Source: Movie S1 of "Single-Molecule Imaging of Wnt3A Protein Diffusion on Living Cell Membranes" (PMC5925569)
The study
The authors attach a fluorescent dye to purified Wnt3A, a secreted, lipid-modified signalling protein, add it to living Drosophila cells and use single-molecule fluorescence imaging and tracking to ask how it interacts with the cells.

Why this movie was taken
It examines labelled Wnt3A (ATTO680 is the main dye; added at 1-2 nM, in buffer with 1% serum) with Schneider 2 (S2) cells, which do not express Frizzled receptors or Wnt. Cells are plated on concanavalin A-coated glass, which flattens them. Imaging is highly inclined, laminated-sheet fluorescence, 20-30 ms per camera frame. Bright spots are labelled molecules; circles mark starting positions of tracks found by software. There are two panels, and their content differs between first and last frames: white-light with circles (left) and fluorescence (right) at first; fluorescence (left) and accumulated circles (right) at the end. How the display changes between them is unsure. Printed clock 0.00 to 89.76 s. Scale bar 10 µm.

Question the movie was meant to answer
Where in the imaged area do tracks of labelled Wnt3A start over the recording?

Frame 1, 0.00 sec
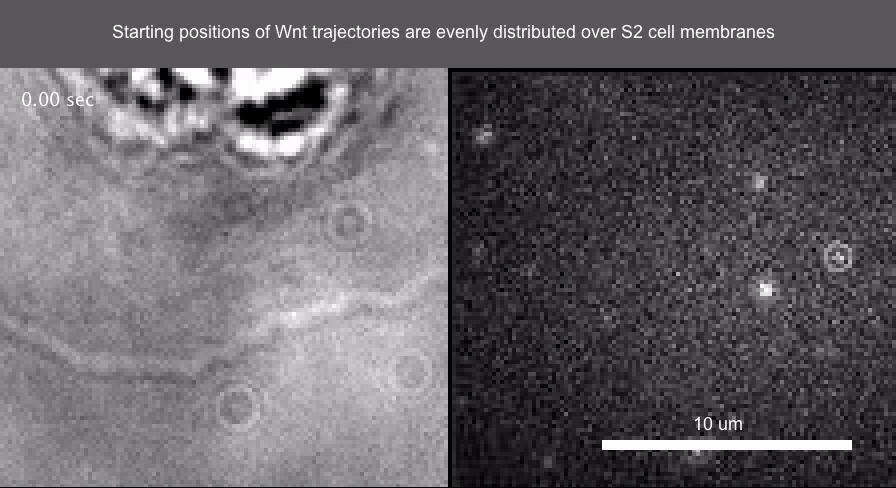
Wnt3A carries a palmitoleate lipid that keeps it poorly soluble in water and, in responding cells, fits into a groove on Frizzled receptors. These S2 cells lack Frizzled, so the experiment asks where Wnt3A can still dock: anywhere on the plasma membrane, perhaps by its lipid or through surface glycans such as heparan sulfate proteoglycans, or only at favoured sites.

The white-light view shows part of a cell flattened on concanavalin A. Its thick, granular body, probably holding the nucleus and organelles, grades into a thin lamella that ends at a wavy margin; beyond lies either coated glass or a neighbouring cell, which I cannot tell apart here.

At time zero only a handful of Wnt3A molecules are held long enough to form compact spots, as expected at 1–2 nM. A protein diffusing freely in buffer would smear within a 20–30 ms exposure, so these are probably bound or slowed, while the diffuse haze may include unbound Wnt3A and cell autofluorescence. One spot is circled as a track start. If the panels are aligned, it sits on the lamella near the margin, and other spots fall on both sides of that margin. So few molecules cannot yet reveal a spatial preference, and one frame cannot show movement.

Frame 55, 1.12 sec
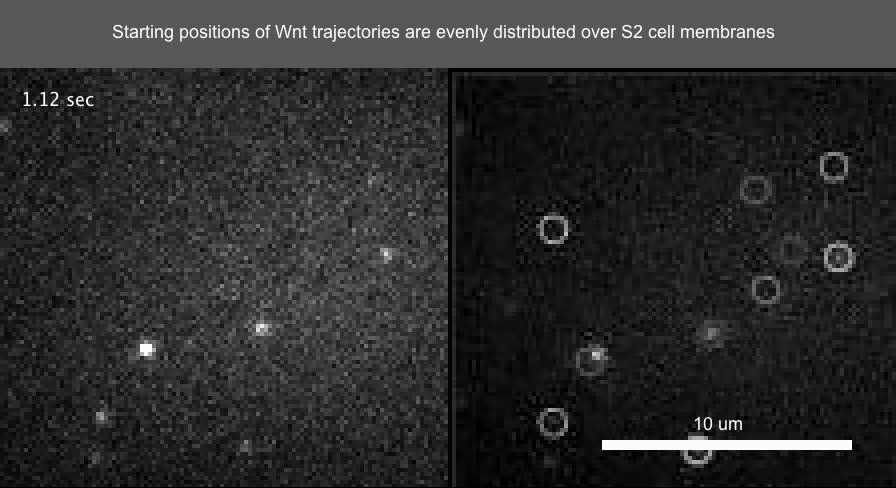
Wnt3A keeps landing on these Frizzled-free cells, is held briefly and is lost again, so membrane capture does not seem to need the receptor. Within about a second the track starts grow from one to roughly nine. Against the white-light outline, most lie on the lamella, a couple at or near its margin and two beyond it, so the cell may not be the only surface holding Wnt3A. None yet sits over the thick body, but that is too few to test evenness, and its membrane may lie outside the light sheet.

The molecules differ in mobility. One on the lamella stays almost in place throughout; another near the margin holds from about 0.5 s with only submicron shifts. The bright molecule seen at time zero appears to wander one to two microns, leaving its circle behind, and is gone by 0.64 s. Such wandering would suit loose, probably lipid- or glycan-mediated attachment, while the still ones may be more firmly held. Disappearance could mean release, or dye bleaching or blinking.

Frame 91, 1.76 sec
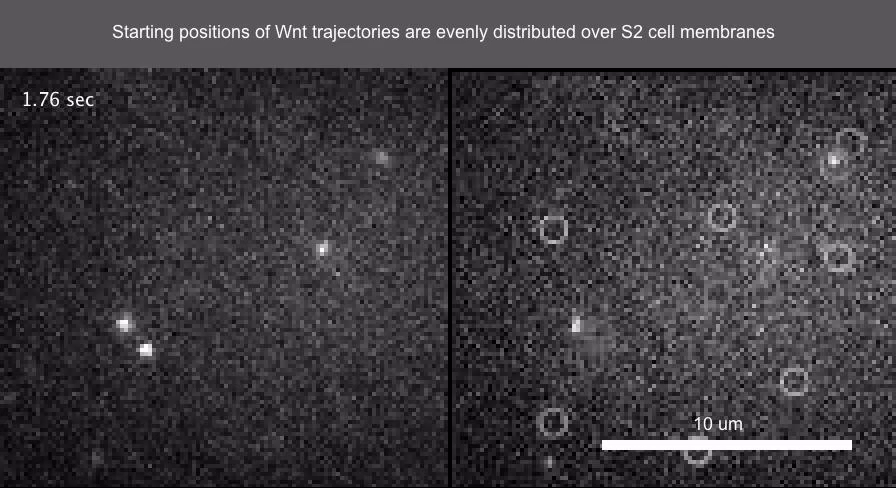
Wnt3A binding is sorting into very different mobilities, even over about a micron of the cell edge. The molecule held near the margin since about 0.5 s does not move, while a second, first seen about a micron away at 1.28 s, ends up roughly 1.4 µm from where it appeared by 1.76 s, if it is the same molecule through a dim moment. A difference this local argues for different attachments: the mover is probably loosely held in the membrane, and the still one anchored to a matrix or glycan site, clustered, or stuck to the glass.

The long-held lamella molecule vanishes between 1.28 and 1.44 s, by release or bleaching, while others appear, mostly over the lamella. Capture sites are therefore still being visited elsewhere: recorded starts rise from about nine to fifteen by 1.60 s. Circles that then fade reflect a contrast change, not lost binding. Fifteen starts still cannot establish evenness.

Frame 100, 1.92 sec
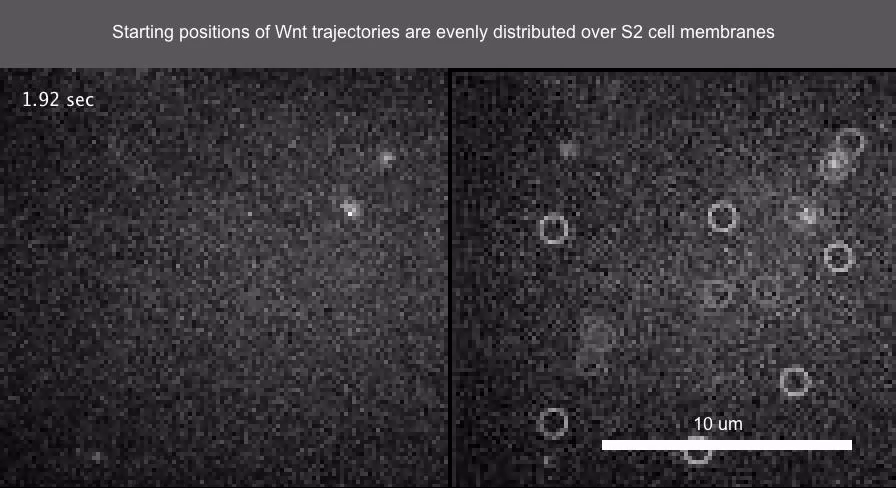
Wnt3A is leaving sites on or beside this Frizzled-free cell within a fraction of a second, consistent with transient capture. Both members of the closely spaced pair, the still molecule and its mobile neighbour, are gone 0.16 s later. Other spots persist, so the illumination has not simply dropped. Release or dye bleaching or blinking could explain each loss, and their coincidence alone does not mean they were linked.

Another molecule vanishes over the lamella, and a similarly bright one appears about 2 µm away. If it is the same Wnt3A, it is diffusing very fast for a membrane-bound protein, so it may instead have hopped through the fluid, or a different molecule may have landed. The one farther along shifts only about 0.2 µm, so restrained binding persists alongside the loss and possible rapid movement.

Two faint circles now show on the cell, as new starts or older ones regaining contrast. They add little evidence about evenness.

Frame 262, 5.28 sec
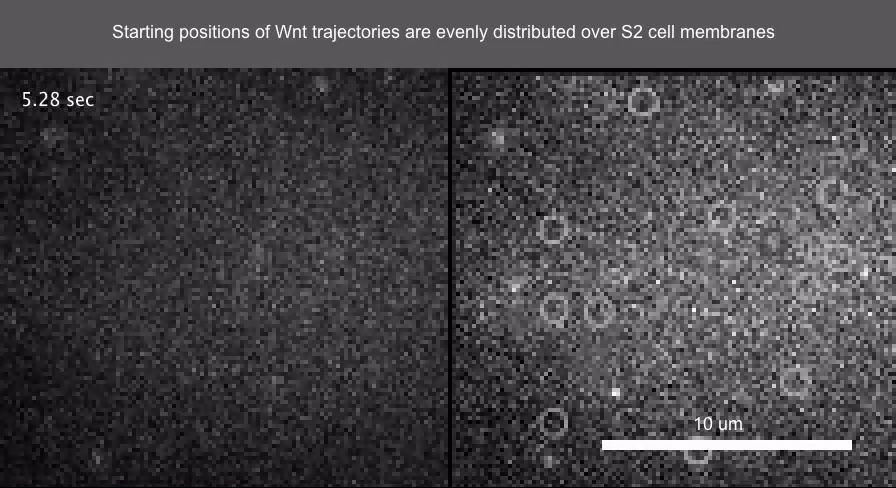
Wnt3A keeps visiting this Frizzled-free cell, but arrivals are irregular. About seven molecules are held together at 3.04 s, only one or two at 4.16 s, and a few dim ones by 5.28 s, so each stays briefly and, at 1-2 nM, numbers swing by chance. The brighter haze behind the circles is rescaled contrast, not Wnt3A accumulating.

Visible track starts reach about twenty by 4.64 s. Roughly eight fall in a strip some 6 µm long on or near the lamella, around the two molecules bright at 1.92 s. That could mean favoured capture sites, better illumination or focus there, or one wandering molecule counted repeatedly after blinking. Nearby, a molecule seen at 3.52, 4.16 and 4.64 s, if the same one, shifts 0.6-0.9 µm each time, suggesting loose attachment. New starts elsewhere argue against a single hotspot.

One dim, uncircled spot far from the strip is in the same place at both ends of the interval, so it is probably immobilised, perhaps on glass, or a fluorescent contaminant.

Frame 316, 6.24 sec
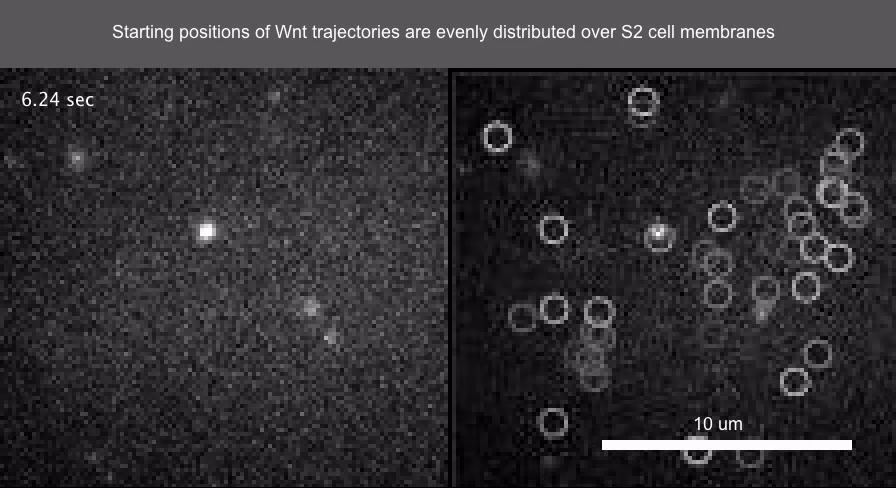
Wnt3A shows a sharp contrast between roaming and held molecules. One spot stays put for about 0.3 s, then turns up roughly 2 µm away, moves back a similar distance and slows to steps under 0.5 µm. No new start is circled along its route, so it is plausibly one molecule: loosely held by lipid and then briefly restrained, or hopping through the fluid, since such jumps are fast for a membrane protein. A second stays within about 0.5 µm from 5.44 to 6.08 s and is then lost from there, by release or bleaching. At 6.24 s a bright molecule appears with a new start, and two others sit about 1.4 µm apart.

The sudden wealth of circles mostly reflects darker contrast, so my count of about twenty was probably too low. The roughly 35 starts are widespread but bunched, with about ten in the earlier strip. Their chain-like overlaps fit repeated detection of wandering Wnt3A or preferred sites; evenness remains unproven.

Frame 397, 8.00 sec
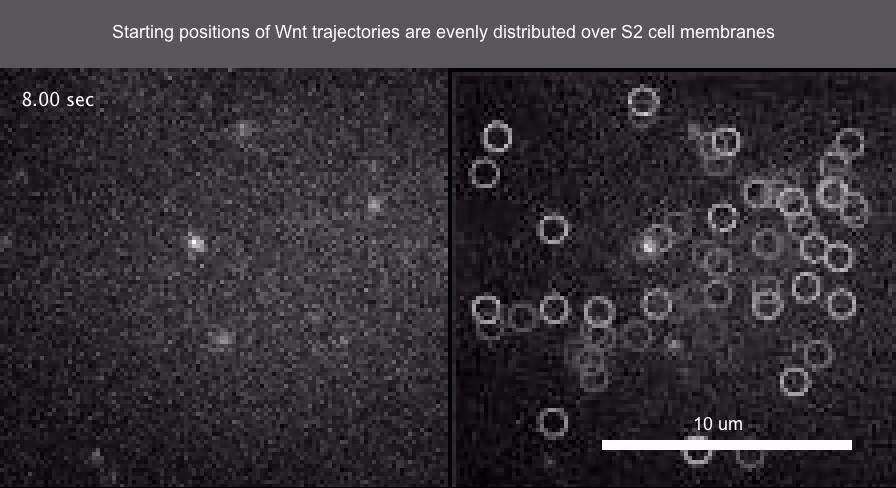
Wnt3A arrives in a short cluster of visits. About four molecules are held at 6.24 s, roughly eight or nine by 7.04 s and about five at 8.00 s. That is plausible chance fluctuation at 1-2 nM and shows no sign of lasting accumulation.

One dim molecule, with no new start circled along its path, shifts in steps of up to about 0.9 µm, ending some 2 µm away after 1.1 s. If it is a single Wnt3A, that pace suits loose membrane attachment, probably by lipid. Another, newly circled at 6.88 s, stays within about 0.7 µm until 7.52 s; a dimmer spot about 0.8 µm farther on at 7.68-7.84 s is probably the same molecule working loose. Two bright molecules about 0.9 µm apart are nearly merged at 7.04 s and absent at 7.20 and 7.36 s, yet a bright molecule shows about 0.3 µm from one of their last positions at 7.52 s. Dye blinking would explain that better than release, though a new landing is possible.

The bright molecule of 6.24 s is followed by dimmer spots about 0.5 and 0.7 µm off, so it probably drifted away rather than left at once. Starts reach roughly 45, several in formerly empty areas, which weakens the single-hotspot idea, but bunching persists.

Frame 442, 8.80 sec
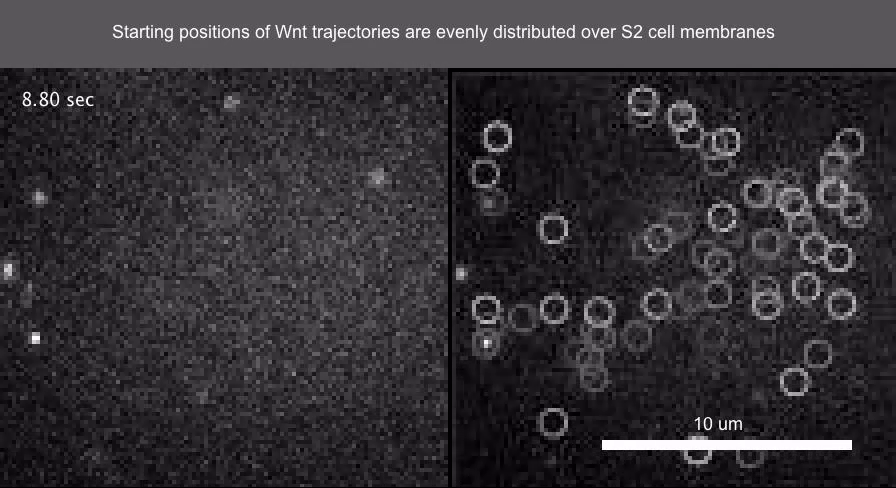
Wnt3A shows mobile and nearly fixed binding side by side. One molecule shifts about 1.2 µm overall between 8.00 and 8.80 s, mostly in sub-micron steps, though it is hard to follow at 8.32 s. It probably accounts for two of the new circles, at 8.16 and 8.64 s, about 0.9 µm apart. That supports repeated counting of a wandering protein as one cause of the bunched starts. A second molecule persists throughout, moving roughly 1 µm by 8.32 s and then less than 0.5 µm per step.

Well away from the densest bunch, a newly circled molecule stays within about 0.1 µm from 8.32 s on. Another spot occupies one position at 8.32, 8.64 and 8.80 s but is missing at 8.48 s, which suggests dye blinking or rebinding at a fixed site. Such stillness could mean a matrix or glycan anchor or sticking to glass, and the cell's extent there is unclear.

The bright molecule of 8.00 s is gone by 8.16 s. Starts reach about 49, but probably represent fewer independent landings.

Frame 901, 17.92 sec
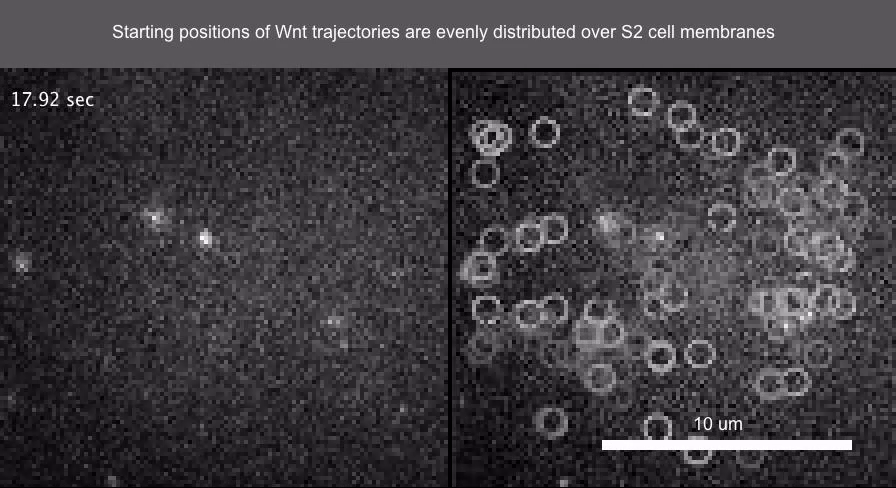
Wnt3A keeps turning over on these Frizzled-free cells: about seven or eight molecules are held together at 13.44 s, only two at 14.88 s, about eight again at 16.48 s and four or five at 17.92 s, so brief capture is balanced by loss through release or bleaching.

The recorded starts rise from about 49 to roughly 70 or more, many overlapping. New ones enter gaps beside the earlier strip and toward its far side, showing that capture is not confined to one privileged site. Yet they also pile up in a few patches. One patch about 3 µm across holds one to three wandering molecules almost continuously from about 9.4 to 12.2 s, then is visited only now and then. That burst suits loosely held Wnt3A lingering and being counted repeatedly better than a permanent docking site.

Firm holding also appears: on the lamella just inside the margin a bright molecule shows at 12.48 s and keeps within about 0.1 µm in nearly every view until 14.56 s, while others move past it. It is probably anchored to a glycan or matrix site or stuck to the glass. The dim fixed spot far from the cell, present since the start, is last seen at 15.04 s. Broad coverage is now clearer, but equal density is not established.

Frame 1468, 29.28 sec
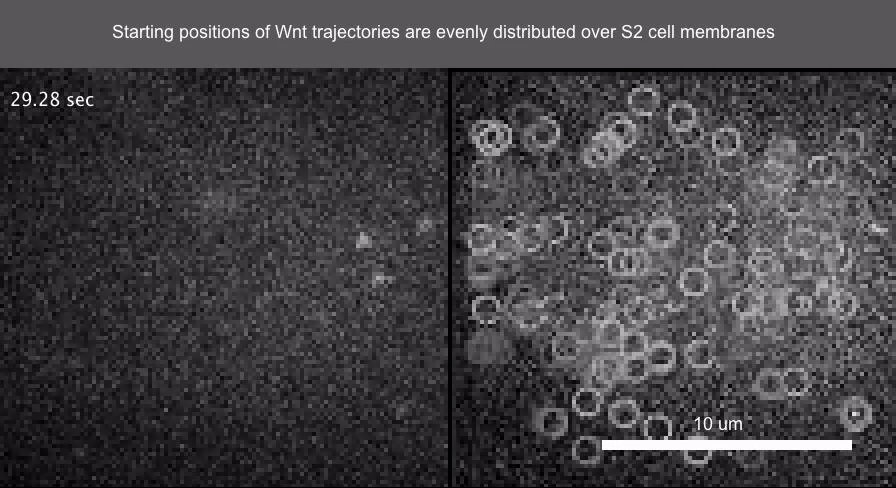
Wnt3A is now docking across the middle of the imaged area, where starts had been sparse, so that gap was probably thin sampling rather than membrane closed to it. Roughly a dozen new starts enter this region, mostly from 21.76 s on, as the total climbs to very roughly 100. Capture still comes in irregular bursts, with five bright molecules at 23.68 s, about nine bright and dim ones at 25.60 s, one or two at 27.52 s and three close together at 29.28 s, alongside a much dimmer spot, so no lasting build-up follows.

Starts still overlap in chains, including a row of about three over 1–2 µm that forms by 21.76 s and probably reflects wandering Wnt3A counted more than once. By contrast, the dim spot recurs at one place from 17.92 to 29.28 s and becomes circled. It is probably a fixed molecule, a contaminant or a reused site, perhaps on glass. Coverage is broadening, but sparser areas remain, notably at the lower edge.

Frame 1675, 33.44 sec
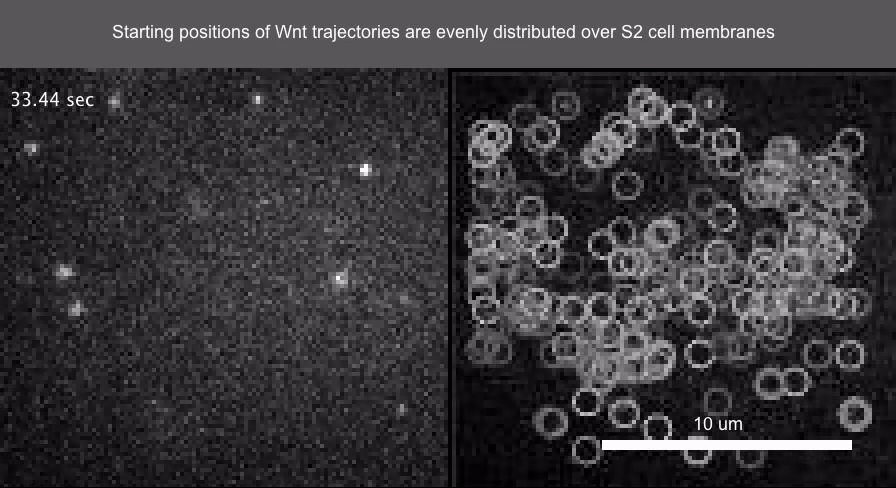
Wnt3A keeps landing widely on these Frizzled-free cells, and one molecule now gives the longest clear example of firm holding by a bright spot. It appears at 30.40 s and remains within about 0.05 µm through 33.44 s, amid the dense starts near the upper end of the earlier strip. A protein loosely held in the membrane should wander farther, so it is probably anchored to a glycan or matrix site, clustered, or stuck to the glass. Around it, most molecules change between views; about seven clear spots are present at the end.

New starts match molecules seen at the sparse upper and lower edges, including one at 31.36 s. The lower edge lies beyond the cell margin seen at time zero, and there moving molecules have so far been about five times rarer per area than on the lamella, so its sparseness probably reflects missing membrane, not chance alone. The uncircled outer rim also contains spots, so tracking probably excludes it; that emptiness says little about binding. Darker contrast reveals perhaps 140 starts, so my earlier count of about 100 was probably too low. Coverage is broad, but dense patches remain.

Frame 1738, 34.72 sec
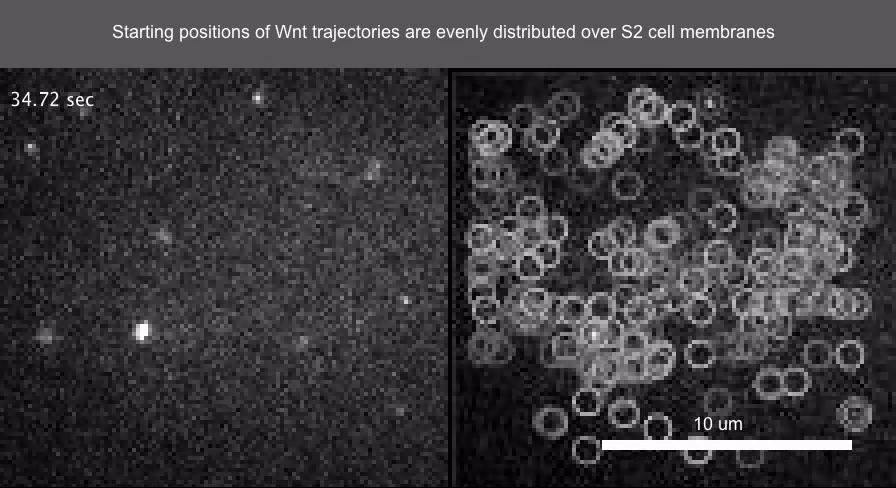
Wnt3A's firmest hold so far now looks composite or prone to blinking. The molecule held since 30.40 s keeps its place to 34.40 s, yet at least half of its brightness goes between 33.60 and 33.76 s. A drop without movement would suit bleaching or blinking of one of several dyes, perhaps in a clustered particle. By 34.56 s the site itself is dark. Dim spots about 0.3–0.5 µm away at 34.56 and 34.72 s probably belong to a separate, wandering molecule, since a similar dim spot lay about 1 µm away at 34.40 s while the held one was still in place. The loss could be release, bleaching or a dark state.

Elsewhere, one molecule stays within about 0.6 µm from 33.60 to 34.24 s and is then lost. A brighter one appears over 4 µm away by 34.56 s, probably a separate landing, and moves about 1.3 µm in 0.16 s, suggesting loose attachment. Two spots along the upper and side edges barely shift, so mobile and fixed states still coexist. No clearly new starts are added, leaving the spatial pattern essentially unchanged.

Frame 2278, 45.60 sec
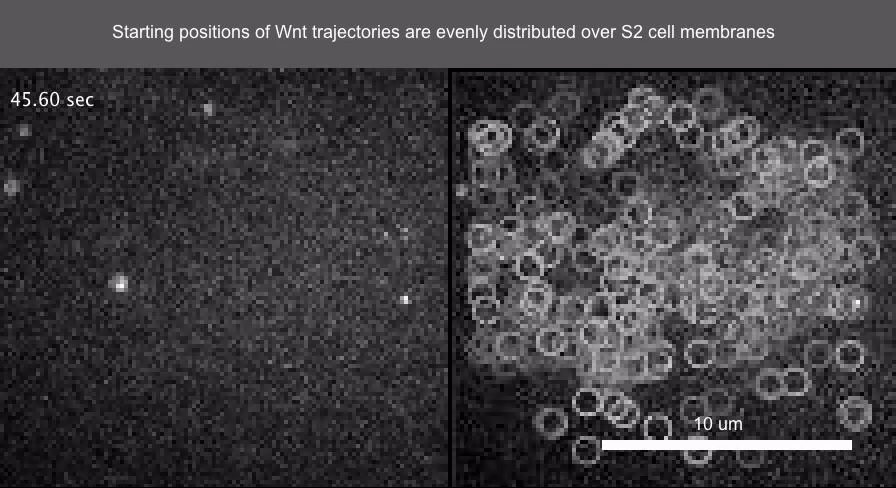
Wnt3A's firm hold returns almost at once. The site held since 30.40 s is bright again at 34.88 s, within about 0.05 µm of its old place, stays so until 41.12 s, then flickers at roughly half brightness and is gone after 42.88 s. So exact a return after less than half a second suits a single particle with blinking dyes better than a new Wnt3A finding the same anchor; the half-bright level, seen before both losses, would suit more than one dye. A spot at the upper edge also goes dark for about 1.4 s and returns in place.

Elsewhere Wnt3A turns over, with about seven or eight spots at most looks and five at 45.60 s, so there is no lasting build-up. New starts thicken the central band and narrow the upper-middle gap, but the lower edge stays sparse, so coverage is broad rather than uniform.

Two fixed spots lie near one side edge, over 4 µm apart. The one noted from 17.92 s, well beyond the margin, grows faint and intermittent after about 37 s and is last clear at 44.48 s. The other, close to the margin, is present in nearly every view to 45.60 s. Both could be Wnt3A on glass or contaminants.

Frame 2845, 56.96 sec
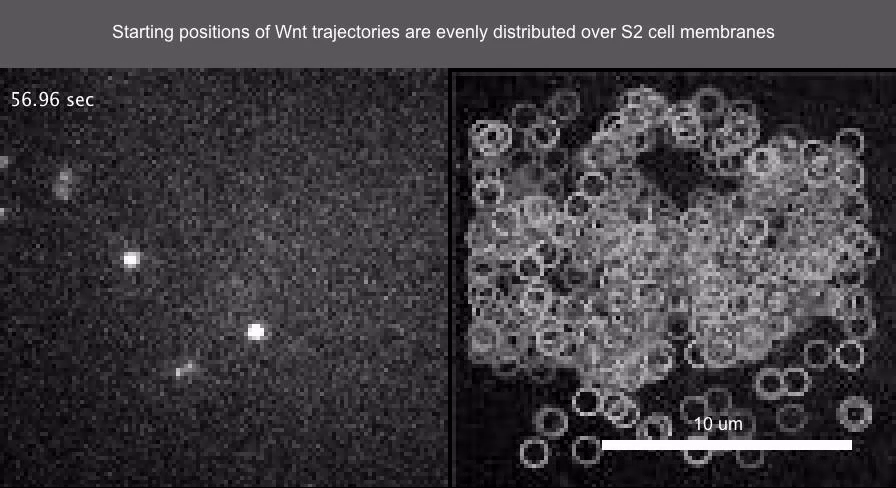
Wnt3A has found another firm hold on or beside these Frizzled-free cells. A bright molecule under or beside the thick body keeps within about 0.05 µm in every view from 47.04 to 55.36 s, is dimmer at 55.52 s and is gone at 55.68 s. More than 8 s without wandering suits an anchor such as glycan or matrix, or sticking to the glass; its abrupt loss could be release or bleaching. Elsewhere spots change between views, from about five to roughly eleven at 55.04 s and six or so at the end, swings that chance arrivals would give without lasting accumulation.

The fixed spot near the margin at one side edge is no longer steadily visible after 45.60 s. The other fixed spot on that side, well beyond the margin, shows again in place for about 1.6 s from 51.52 s, which suits a blinking dye or a reused site, probably on glass.

New starts thicken the central band and shrink a lower-middle gap. An upper-middle gap of about 2–3 µm, below the thick body, stays open although molecules land beside it. It could be membrane lifted out of the light sheet or fewer docking sites, so coverage is broad but still not demonstrably even over the whole cell.

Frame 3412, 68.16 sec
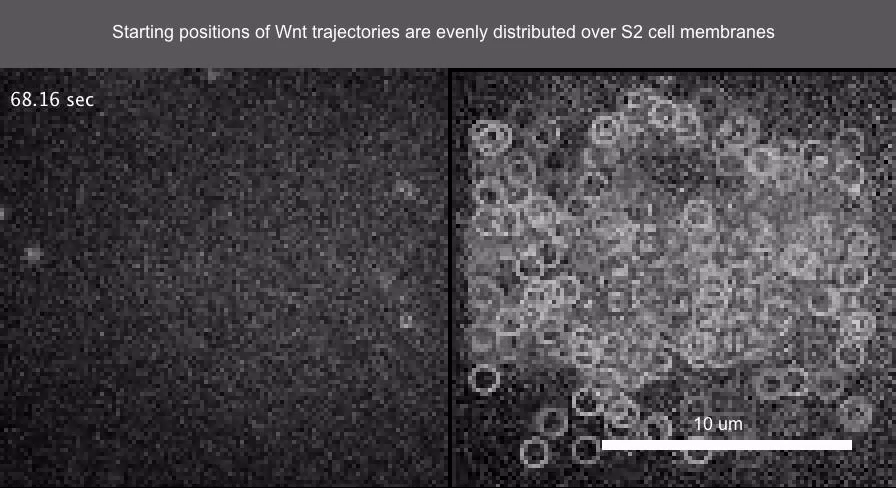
Wnt3A keeps docking briefly on these Frizzled-free cells without building up: about six molecules are held at 56.96 s, three or four at 60.64 s, some nine at 66.24 s and five dim ones at 68.16 s. The brighter grey behind the circles is rescaled contrast.

The sparse lower margin is reached again, but differently from the lamella. A molecule near one lower corner, about 2 µm beyond the cell margin, appears brightly at 63.84 s, gains a start, does not move and has faded by 64.48 s. Such a still visitor suits sticking to glass better than membrane. Another start joins the pair near the lower edge by 66.24 s. A dim spot near one side edge, circled by 60.64 s and just beyond the margin, also keeps its place through 68.16 s, which suggests another fixed anchor, glass sticking or a contaminant.

The upper-middle gap persists. At 66.24 s a broad, blurred spot lies at its lower rim and a compact one at its side. The blur could be Wnt3A moving during exposure or lying out of focus, perhaps on raised membrane, so fewer tracked starts need not mean less binding.

